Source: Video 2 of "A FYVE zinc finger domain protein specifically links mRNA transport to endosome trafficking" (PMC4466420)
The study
The authors work with hyphae of the corn smut fungus Ustilago maydis. They ask how messenger RNAs and the proteins bound to them are connected to membranes inside these long, polarised cells, using gene deletions, truncated proteins, binding assays and live imaging.

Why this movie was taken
It is a reference recording for comparison with other Gfp-tagged proteins. The strain is AB33rrm4-Gfp, in which the RNA-binding protein Rrm4 is fused to Gfp; no other mutation or drug treatment is stated. AB33 cells are switched to hyphal growth by changing the nitrogen source, and hyphae are usually filmed 6-9 h later. There is a single panel showing one hypha lying horizontally. Contrast is inverted, so darker means more Gfp fluorescence. There are 150 frames of 150 ms each; the printed clock, in seconds, runs from 00.000 to 22.350. Scale bar 10 µm. The paper's text for this movie does not say which end of the hypha is the growing tip.

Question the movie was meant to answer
Where is the Rrm4-Gfp signal within the hypha, and how does it behave over time?

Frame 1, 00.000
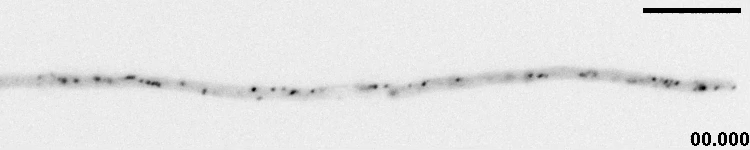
The hypha is a single long polarised cell that must supply its growing end from a distant cell body, and Rrm4 is part of its long-range delivery system. Earlier work in *U. maydis* showed that Rrm4 binds mRNAs, including septin transcripts, and rides on the cytoplasmic face of early endosomes. Kinesin-3 and dynein haul these endosomes in opposite directions along microtubule arrays, so cargo shuttles along the whole cell and messages are spread and translated on the way. Rrm4 is not a membrane protein, so something must hold it on the endosome; that link is what the study examines. This otherwise unmodified strain shows the normal pattern that mutants can be compared with.

Here Rrm4-Gfp is concentrated in dozens of discrete puncta scattered along roughly 75 µm of hypha, right up to the one end in view, above a weaker cytoplasmic haze that is probably unbound protein plus autofluorescence. This fits Rrm4 clustered on many small carriers, although no endosomal marker is present to prove it. In the close-up, several puncta line up in a row, as if sharing a track, and one is drawn out along the cell axis, either because it moved during the exposure or because neighbouring carriers are unresolved. A single frame cannot show which puncta are travelling.

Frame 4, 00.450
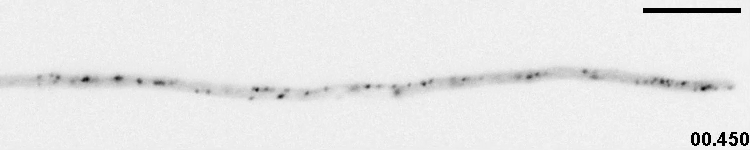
Motors are hauling the Rrm4 carriers along the hypha in both directions, which the first frame could not show. In the close-up, one Rrm4-Gfp punctum moves toward the visible cell end at roughly 2 µm/s while its neighbour travels the opposite way at a similar speed, until their signals overlap. They may be about to pass on adjacent tracks or may touch; fusion cannot be inferred. Each covers about 1 µm in 0.45 s in steady steps, too directed for diffusion and consistent with the kinesin-3 and dynein transport known for early endosomes, though neither motor is labelled.

The drawn-out signal also heads away from the visible end, at about 2.6 µm/s. It is longer than exposure blur at that speed predicts and shortens slightly by the end, so it is probably two carriers close together or a stretched endosome. Not all carriers run: the strongest signal near the visible end barely shifts, perhaps a paused cluster.

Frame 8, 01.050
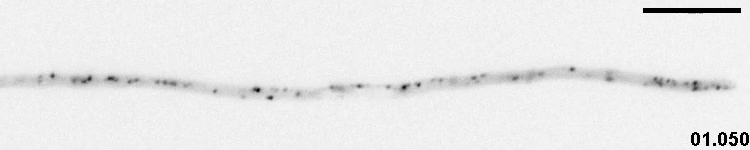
Rrm4 carriers keep moving both ways along the hypha, and individual runs now differ in speed. In the middle of the cell, a strong Rrm4-Gfp punctum recedes from the visible end at about 1.4 µm/s while a fainter one just ahead moves toward that end at a similar speed. At the hump, another travels away at about 2 µm/s. A bright carrier farther from the end slows from nearly 3 µm/s to below 1 µm/s, perhaps because its motors are detaching or a second motor set is opposing them; neither is visible.

Another carrier moving toward the end runs into a blurred, slower signal, and the two become one compact, stronger spot. Overlap or movement into focus would look the same, so fusion is not shown.

The strong signal near the visible end loosens into several weaker puncta, supporting the earlier idea of a temporary cluster rather than one large carrier.

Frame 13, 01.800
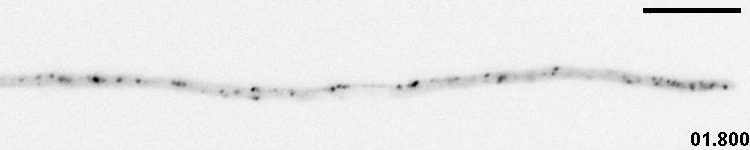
Rrm4 carriers meet on their two-way routes, and neighbours only a micrometre or so apart behave independently, so each probably has its own motor balance rather than drifting with the cytoplasm. In the close-up, a strong Rrm4-Gfp punctum sits almost still for about 0.3 s, then speeds up to roughly 1.5 µm/s toward the visible end. A second carrier heads the other way at about 2 µm/s, and they meet as one intense spot. Summed signal at a crossing would look the same as fusion, so whether they separate again is the test. A third follows in the second's direction, leaving a pause or slow start for about 2 µm/s.

In the middle of the cell, one carrier runs away from the visible end until it lies beside a nearly stationary one. They stay separated across the hypha's width, which suggests separate tracks. The carrier at the hump quickens as it recedes. Near the visible end, one punctum barely moves while another passes it and runs on toward the end at about 2.3 µm/s, so arrivals continue through the crowd.

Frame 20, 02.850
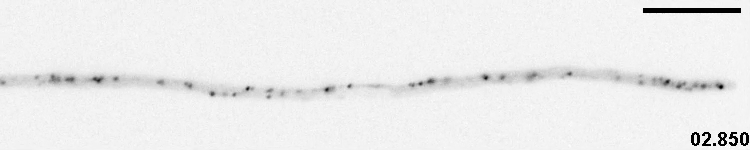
Carriers that met on their two-way routes now come apart, so most of these encounters look like passing or brief contact rather than lasting fusion. The earlier head-on pair separates within about 0.3 s: the carrier that came from the visible end emerges on the far side at over 2 µm/s, while the strong punctum advances another 0.5 µm, stalls as a third carrier reaches it, and starts to drift back. Nearer mid-cell, another intense spot resolves equally fast. Its strongest Rrm4-Gfp punctum continues toward the visible end at roughly 1.5 µm/s, while a weaker one first lags, then follows at nearly 2 µm/s.

The cleanest separation is at the hump, where one signal becomes two: one leaves away from the visible end at about 2 µm/s, the other toward it at about 1.5 µm/s. The side-by-side pair in mid-cell also starts to part in opposite directions, strengthening the case for separate motor control, probably on separate tracks. Opposing motors pulling one endosome in two remains possible. Near the visible end, an arriving carrier and one drifting back coincide as one strong spot.

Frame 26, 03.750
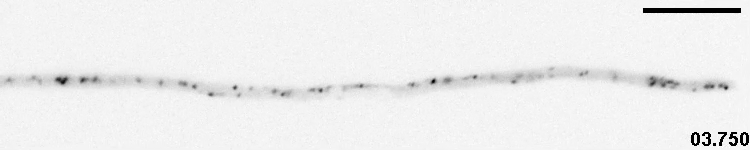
Rrm4 carriers now redistribute near the visible end, splitting a nearly continuous string into two groups. The strong terminal Rrm4-Gfp signal resolves into at least two puncta within 0.15 s, so it was probably neighbouring carriers overlapping. The leading one creeps the last fraction of a micrometre toward the cell end at well under 1 µm/s, while others join behind it at about 1.5 µm/s. Farther back, several puncta shift away from the end and bunch together. The stretch between empties to about 2-3 µm, with only a faint carrier crossing toward the end.

This fits carriers arriving, slowing and waiting where tracks run out. In other work, dynein waiting at microtubule plus ends near hyphal tips picks up arriving endosomes (PMC4148197). One signal also drops back about 1 µm from the terminal group, perhaps a turnaround, but crowding hides whether it is one carrier, and this end is not confirmed as the tip.

Elsewhere transport continues: one mid-cell carrier recedes at about 1.4 µm/s, while others stall or slow. Far from the end, neighbouring puncta gather into one intense, nearly stationary signal, so crowding is not unique to the cell end.

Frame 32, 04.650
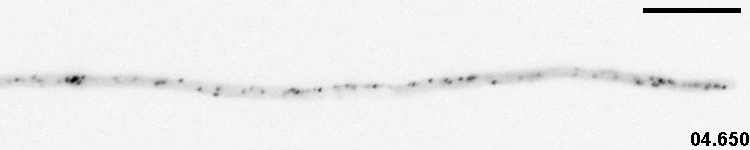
Rrm4 carriers from opposite directions meet in a traffic knot far from the visible end. In the close-up, the strong group of Rrm4-Gfp puncta loosens. A weak punctum leaves away from the visible end at nearly 3 µm/s, while the main signal heads toward that end at about 1.5 µm/s, so the gathering I called nearly stationary was only briefly so. Two carriers come the other way at roughly 1-1.5 µm/s, and the nearer overlaps the main signal within about 0.6 s. The combined signal slows almost to a stop and then lengthens into separable puncta.

This looks like carriers crowding, perhaps as opposing motors obstruct or briefly engage each other, rather than lasting fusion. The spots spread across the hypha's width, so adjacent tracks are also possible.

At the hump, a carrier recedes at about 2.3 µm/s, so the slowdown is local. Near the visible end, puncta partly refill the gap. The leading one reaches its farthest point at about 4.2 s, pauses for only about 0.3 s, and by 4.65 s has begun to move back, so waiting at the end can be short.

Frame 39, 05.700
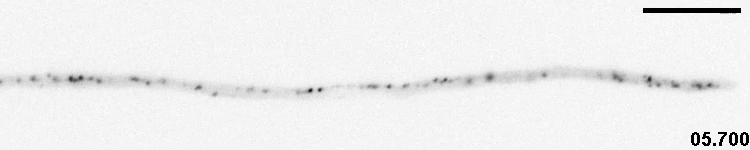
The Rrm4 traffic knot loosens into separate carriers, which argues further against lasting fusion. In the close-up, one Rrm4-Gfp punctum leaves along one side of the hypha at a steady 2 µm/s toward the visible end. A fainter carrier comes the other way at about 2.5 µm/s and probably slips past it on the opposite side, as expected of neighbouring tracks. The puncta left behind spread into a chain and barely advance. Farther along, one approaching carrier runs on while its neighbour pauses, so stopping is decided carrier by carrier.

In mid-cell, a carrier closes in at about 1.3 µm/s behind a stationary one and the two remain distinct, like a queue.

The leading punctum from the visible end keeps withdrawing at roughly 1.4-1.6 µm/s and stays resolved from its neighbours for nearly the whole interval. This is a turnaround of a single carrier, and it fits a switch to the opposite motor, probably dynein if this end is the tip.

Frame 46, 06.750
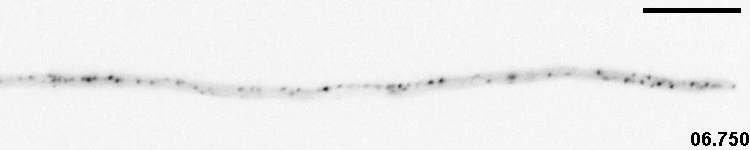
Two Rrm4 carriers pass each other in separate lanes, the cleanest evidence yet that meetings need not mean fusion. In the close-up, one Rrm4-Gfp punctum runs toward the visible end at a steady 1.8 µm/s along one side of the hypha, while a drawn-out signal comes the other way at about 2.3 µm/s along the opposite side. They overlap for about 0.3 s, then separate with neither obviously slowed. Both probably stay on different microtubules, which would keep two-way traffic moving in so narrow a cell.

The traffic knot was only a brief stall: its puncta set off together toward the visible end at roughly 1.6 µm/s, like a convoy, while a weak one drops off the back and leaves the opposite way at a similar speed. Shared direction could mean a shared track or several carriers moving as one.

Nearer the visible end, the strong carrier short of the hump heads toward that end at about 2.2 µm/s. A faint punctum now sits at the extreme end, so carriers apparently reach the end itself and can pause there.

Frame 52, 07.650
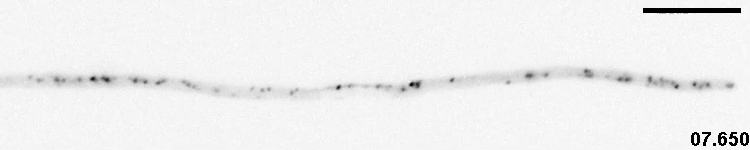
A single Rrm4 signal now splits into carriers driven in opposite directions. In the close-up, the punctum nearer the visible end resolves within 0.3 s. One part continues toward that end at a steady 1.3 µm/s, while the other heads back at roughly 2.6 µm/s. Most likely two overlapping carriers separated, although opposing motors dividing one endosome would look similar.

The returning carrier catches a slower one travelling the same way, and both close in on a strong carrier coming toward them at about 1.3 µm/s. By the end of the interval they sit in a tight but still resolvable cluster. Its strongest punctum darkens, perhaps by overlap or a better focus, so fusion is not shown.

Far from the end, the receding carrier that had just made a clean pass now runs head-on into the convoy. They form one intense spot for about 0.3 s, then it emerges on the far side at about 1.8 µm/s while the convoy continues toward the visible end, a second crossing by the same carrier. Short of the hump, a weak carrier runs along the cell's edge toward the visible end at about 2 µm/s. At the extreme end, the faint Rrm4-Gfp punctum strengthens as another carrier arrives to wait there.

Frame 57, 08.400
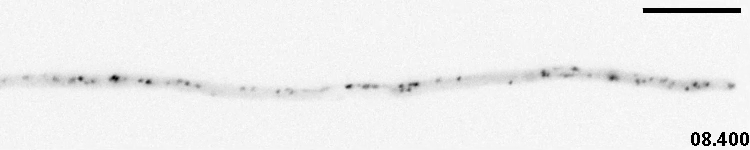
Rrm4 carriers meeting head-on keep their own courses, so crossing now looks like the normal outcome and stalling the exception. In the close-up, a strong Rrm4-Gfp punctum recedes from the visible end at about 1.6 µm/s, while a weak one runs toward it at a similar speed. They overlap around 0.3-0.45 s and separate without obvious slowing, as expected if each stays with its own motors and probably its own track. Just ahead, two more coincide as one spot and then part, though crowding leaves their identities less certain.

Beside these crossings, a close pair advances together at roughly 1.2 µm/s, perhaps physically joined or sharing a track.

The mid-cell cluster compacts for about 0.15 s, then spreads into several puncta across the hypha's width, so its darkening was mostly overlap. At the hump, opposing carriers approach at about 2 µm/s each. Between these busy zones, the weak carrier running along the cell's edge at about 2 µm/s stops abruptly at about 7.8 s and stays put, with nothing visible in its way. Its motors were therefore working until it parked; they probably let go or it was caught. The extreme-end punctum also waits.

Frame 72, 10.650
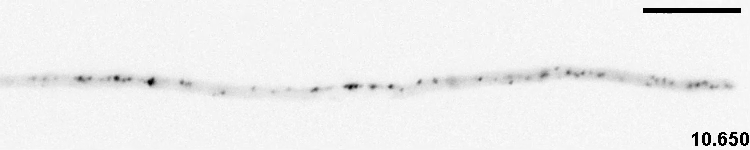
Not every encounter between Rrm4 carriers is a simple crossing, so my earlier view of crossing as the norm needs qualifying. In the close-up, a strong Rrm4-Gfp punctum creeps toward the visible end at about 0.8 µm/s and runs into carriers coming the other way. They form a tight row that recedes together at just under 2 µm/s, then stalls by about 10.5 s, and no equally strong punctum emerges on the far side. The slow carrier probably reversed, with opposing motors taking over or neighbours towing it, though crowding could hide a crossing.

Beside it, a carrier nearly stalled for about a second then leaves away from the end at just over 1 µm/s, while a weaker companion stays behind.

The close pair seen earlier separates at about 9.0 s, so it was not firmly joined: one part stalls for the rest of the interval, while the other runs on at about 1.9 µm/s. The runner meets an oncoming carrier that is not seen to emerge beyond it, perhaps another reversal.

The punctum at the cell's edge stays parked for the full 2.25 s, so it is probably detached from active motors or tethered. Near the visible end, the crowded group loosens into weaker puncta, showing that waiting there is temporary.

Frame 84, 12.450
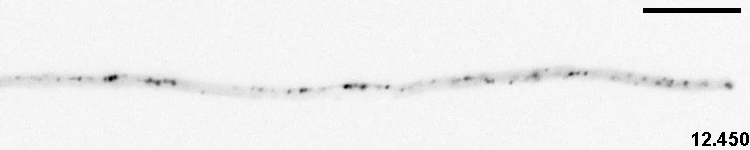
Rrm4 carriers bunch and separate again, with most of the group going one way, so a crowd can release its members without lasting fusion. In the close-up, the strong Rrm4-Gfp signal stalls for about 0.3 s, then loosens, and its leading part heads toward the visible end at roughly 1.5 µm/s. Two carriers catch up from behind at about 2 µm/s, briefly look like one intense spot, and then spread into separate puncta. Another carrier approaches from the visible end at about 1.4 µm/s, but its identity is lost in the crowd.

Weak puncta run away from the end at just over 2 µm/s, and the first reaches a strong carrier, the half of the former pair that had stalled and then begun creeping the same way. Slow carriers are thus overtaken or joined, probably because each has its own motor balance.

The parked punctum at the cell's edge has now held still for about 4.6 s amid this traffic, strengthening the case for tethering or motor loss. At the extreme end, the signal intensifies as a carrier that had set out from about 2.5 µm back arrives and stops there.

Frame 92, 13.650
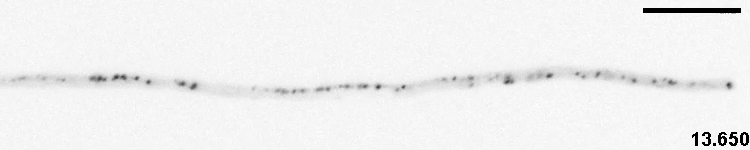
The bright Rrm4 crowd breaks up as carriers stream away from the visible end, showing that its strength came mainly from overlap. In the close-up, the intense signal holds still for about 0.3 s, then resolves into two puncta and finally a string of weaker Rrm4-Gfp spots. Its rear part withdraws at roughly 1.5 µm/s.

Two well-separated carriers follow in the same direction at about 1.5 µm/s, keeping a spacing of just over 1 µm. Similar motors on a shared track could explain this, as could a physical link. The first of a nearby overlapping pair joins this retreat, while its partner continues toward the visible end at about 1.5-2 µm/s, so opposite runs start side by side.

The mid-cell group also spreads into a chain of distinct puncta, evening out its Rrm4 distribution. The parked punctum and the extreme-end signal persist, again showing that pauses are local rather than a cell-wide slowdown.

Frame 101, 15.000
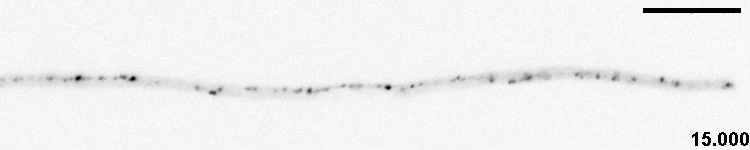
Some Rrm4 carriers now travel as one compact unit, which a simple crossing would not produce. Far from the visible end, a loose group of Rrm4-Gfp puncta tightens within about 0.45 s into one strong signal. It recedes at a steady 1.7 µm/s for more than a second without coming apart. Its members probably share a track or are physically joined; fusion is possible but cannot be resolved here.

In the close-up, a neighbouring strong pair creeps toward the visible end at about 1 µm/s, while a carrier comes the other way at just over 1 µm/s. They coincide as one intense spot only at the end of the interval, so their separation is untested. A weak punctum leaves this group away from the end.

The sparse stretch nearby starts to fill from both sides: a pair enters at about 1.5 µm/s toward the visible end, and fainter carriers approach it. In mid-cell, another strong signal stalls for about 0.6 s, so pausing remains local.

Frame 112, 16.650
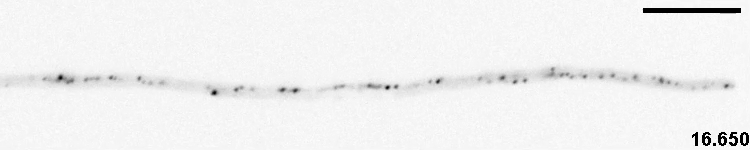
Rrm4 carriers that met head-on now part, answering the separation question left open last time. In the close-up, the intense spot resolves within 0.3 s: a strong Rrm4-Gfp punctum recedes from the visible end at a steady 1.3 µm/s, while its partner moves toward that end at a similar speed, then stalls for about a second.

The compact group farther back slows from about 1.8 to 0.7 µm/s, as weaker puncta appear beside it. Its earlier strength was therefore probably partly overlap, although its dense core stays together. A weak carrier emerging from its side meets one receding at about 2 µm/s; they look like one spot for an instant, then separate.

The pair that entered the sparse stretch stops near the cell's edge as one very strong spot and moves less than 0.2 µm for the whole interval. A lighter companion runs on, a weak follower joins the spot, and a carrier coming the other way slips past on its far side, so the halt does not block the hypha.

In mid-cell, the stalled signal loosens into a string. The edge punctum's site has brightened as carriers on that side reached it, and its signal ends about 0.4 µm nearer the visible end, so the parked carrier can no longer be told apart.

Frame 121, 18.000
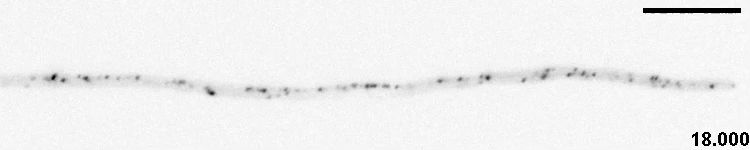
A cluster of Rrm4 carriers pays out its members one after another, while a neighbouring carrier changes speed independently. In the close-up, the rear strong Rrm4-Gfp signal creeps away from the visible end at well under 1 µm/s, then stretches into a curved chain toward the hypha's opposite side. Its leading punctum runs off there at about 2 µm/s, and by the end separate puncta trail behind and the parent signal is weaker. Carriers probably left a shared crowd for an adjacent track; pulling on a stretched endosome is possible but unproven.

The carrier ahead also recedes, slowing from about 2 to below 1 µm/s, as a strong one approaches at roughly 1 µm/s; they have not met. The latter was crossed earlier by a weak carrier receding at about 2.5 µm/s, another clean pass.

At the extreme end, the strong waiting punctum withdraws by about 1.5 µm, leaving only a faint signal. It is alone and stays resolved throughout, so this is a true turnaround after a wait of more than 3 s. At the former parking site on the cell's edge, a punctum sets off toward the visible end at about 1.4 µm/s from about 17.1 s, so a halted carrier can probably start again.

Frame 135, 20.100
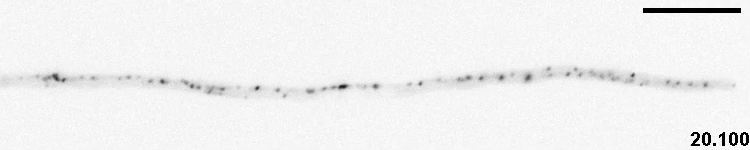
Rrm4 carriers recede as a crowd whose members repeatedly bunch and loosen, so they share a direction without behaving as one rigid unit. In the close-up, a row of Rrm4-Gfp puncta moves away from the visible end at about 1.5 µm/s, compacts, spreads into a string, and tightens again as its strongest part slows. Similar motor activity on shared or neighbouring tracks probably keeps them together while individual speeds differ; loose physical links are also possible.

Ahead of them, a carrier advances toward the visible end at about 1 µm/s until its signal becomes a long streak, after which puncta lie on both sides and one recedes at about 1.2 µm/s. Crossing or reversal would both fit.

Farther from the visible end, a strong signal stays put for about a second, then loosens into a chain. The carrier that left the extreme end withdraws about another 1.5 µm in 0.75 s, halts roughly 4 µm short of the end, and at about 19.2 s most likely turns again, heading back toward the end at about 1.2 µm/s. A weak neighbour overlaps it at the turn, so its identity is likely rather than certain. Carriers can therefore change direction without reaching the cell end.

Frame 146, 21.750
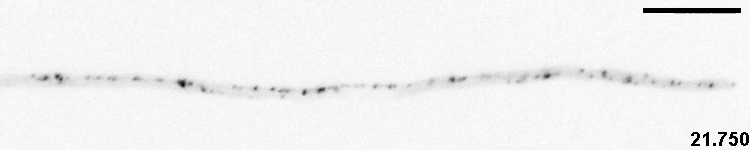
Rrm4 carriers converge from both directions on a slow chain, which condenses into one intense signal while traffic continues past it. In the close-up, a row of Rrm4-Gfp puncta barely shifts for about 0.6 s as two carriers approach from behind, running toward the visible end at 1-2 µm/s. The chain then tightens within about 0.3 s at the side away from that end. Carriers probably jam where opposing runs meet; overlap and fusion would look alike, and the movie has almost no time left to show them parting.

On the other side, a carrier recedes from the visible end at a steady 2 µm/s and comes up beside the crowd, still separate. A punctum probably released from the chain passes it toward that end at about 1.6 µm/s, along the opposite side of the hypha, again suggesting separate tracks.

In mid-cell, a compact strong signal recedes at up to 2 µm/s for about a second, then slows to below 1 µm/s while staying compact, so this group has not come apart. Near the visible end, the carrier heading back halts about 2.3 µm short of the end for roughly 0.8 s, then starts to withdraw again.

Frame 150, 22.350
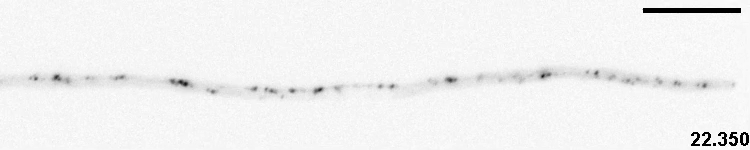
Rrm4 carriers in the jam come apart in the last 0.15 s, so its members evidently had not fused permanently. In the close-up, a small Rrm4-Gfp punctum first merges into the crowd from the visible-end side, and the signal holds almost still for about 0.45 s before resolving into at least two strong puncta. Another carrier slips out at roughly 1.3 µm/s away from the visible end and meets one arriving the opposite way at about 2.3 µm/s; the movie ends before they can be told apart.

Outside the jam, a carrier recedes steadily at about 2.5 µm/s, so the block is local. Beyond the hump, opposing carriers close in, while the strong punctum near the extreme end withdraws at about 1 µm/s.

Over 22 s, Rrm4 occupied the whole visible hypha in shuttling, pausing and regrouping puncta. This fits endosomal transport by opposing motors, though motors, endosomes and mRNA are unlabelled here.

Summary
*U. maydis* hyphae spread mRNA along one long cell by loading Rrm4 and its bound messages onto early endosomes, which earlier work showed are hauled along microtubules by kinesin-3 and dynein (PMC9249222). Here, Rrm4-Gfp occupied discrete puncta along roughly 75 µm of hypha at 0 s. By 0.45 s they were running both ways, mostly at 1-2.5 µm/s. Carriers met, overlapped and usually separated; one receding carrier made two successive crossings (about 6.6 and 7.3 s), the first with the pair on opposite sides of the hypha. Some encounters became brief jams (about 4.65 s and 21.75 s) that loosened within about a second, and in others a carrier probably reversed (about 2.3 and 10 s). Some carriers became groups travelling together: one compacted by 15.0 s, then slowed by 16.65 s. At the visible end, carriers arrived, waited from about 0.3 s to over 3 s, and turned back (from about 4.5 and 16.2 s). The second of these most likely turned toward the end again at about 19.2 s, then withdrew once more from about 21.5 s. The overall pattern persisted to 22.35 s, apart from gradual dimming that probably reflects bleaching, while individual carriers constantly changed places, so the distribution looks like a dynamic steady state maintained by transport.

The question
The movie answers the question clearly for Rrm4-Gfp itself. The protein sits mainly in many small puncta throughout the visible hypha, up to its end, above a weak diffuse signal (0, 3.75, 8.4, 15.0 and 22.35 s). These puncta shuttle in both directions over micrometres, with pauses, speed changes and reversals, including turnarounds of individually followed carriers at the end. Consecutive frames around 0.45, 6.75 and 16.65 s show opposing runs best; the widely spaced stills show only redistribution. The movie answers only partly what this means mechanistically. Directed runs fit endosomal transport, but endosomes, motors, microtubules and mRNA are unlabelled, and nothing here shows how Rrm4 attaches. It provides the normal pattern for comparing other Gfp-tagged proteins.

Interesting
1. Opposing carriers sometimes pass on opposite sides of the hypha (about 6.75 and 21.75 s). Separate microtubules could reduce collisions; in other work, *U. maydis* hyphae contain long bundles of several microtubules (PMC5476193). I am moderately sure of the side-by-side passing, less of the tracks. Two-colour imaging of Rrm4 and tubulin would test this.

2. One punctum ran along the cell's edge at about 2 µm/s, stopped abruptly at about 7.8 s and stayed within less than 0.1 µm until about 13.4 s, when other carriers reached it and hid its identity. A punctum left that site at about 17.1 s. Its motors may have let go, or it may have been tethered for a time. I am sure of the run and the halt, unsure that the same carrier later left. Co-imaging endosomal and motor markers, with longer tracking, would distinguish these.

3. Carriers bunch, travel together and loosen (15.0-16.65 and 20.1 s); one close pair moved as a unit, then split at about 9.0 s. Shared tracks, physical links or transient engagement of opposing motors could explain this. I am confident about the grouping, but crowding obscures identities. Photoconverting single carriers would test whether members exchange material, and faster super-resolution imaging whether they touch. Motor mutants would show which motor drives the grouping.

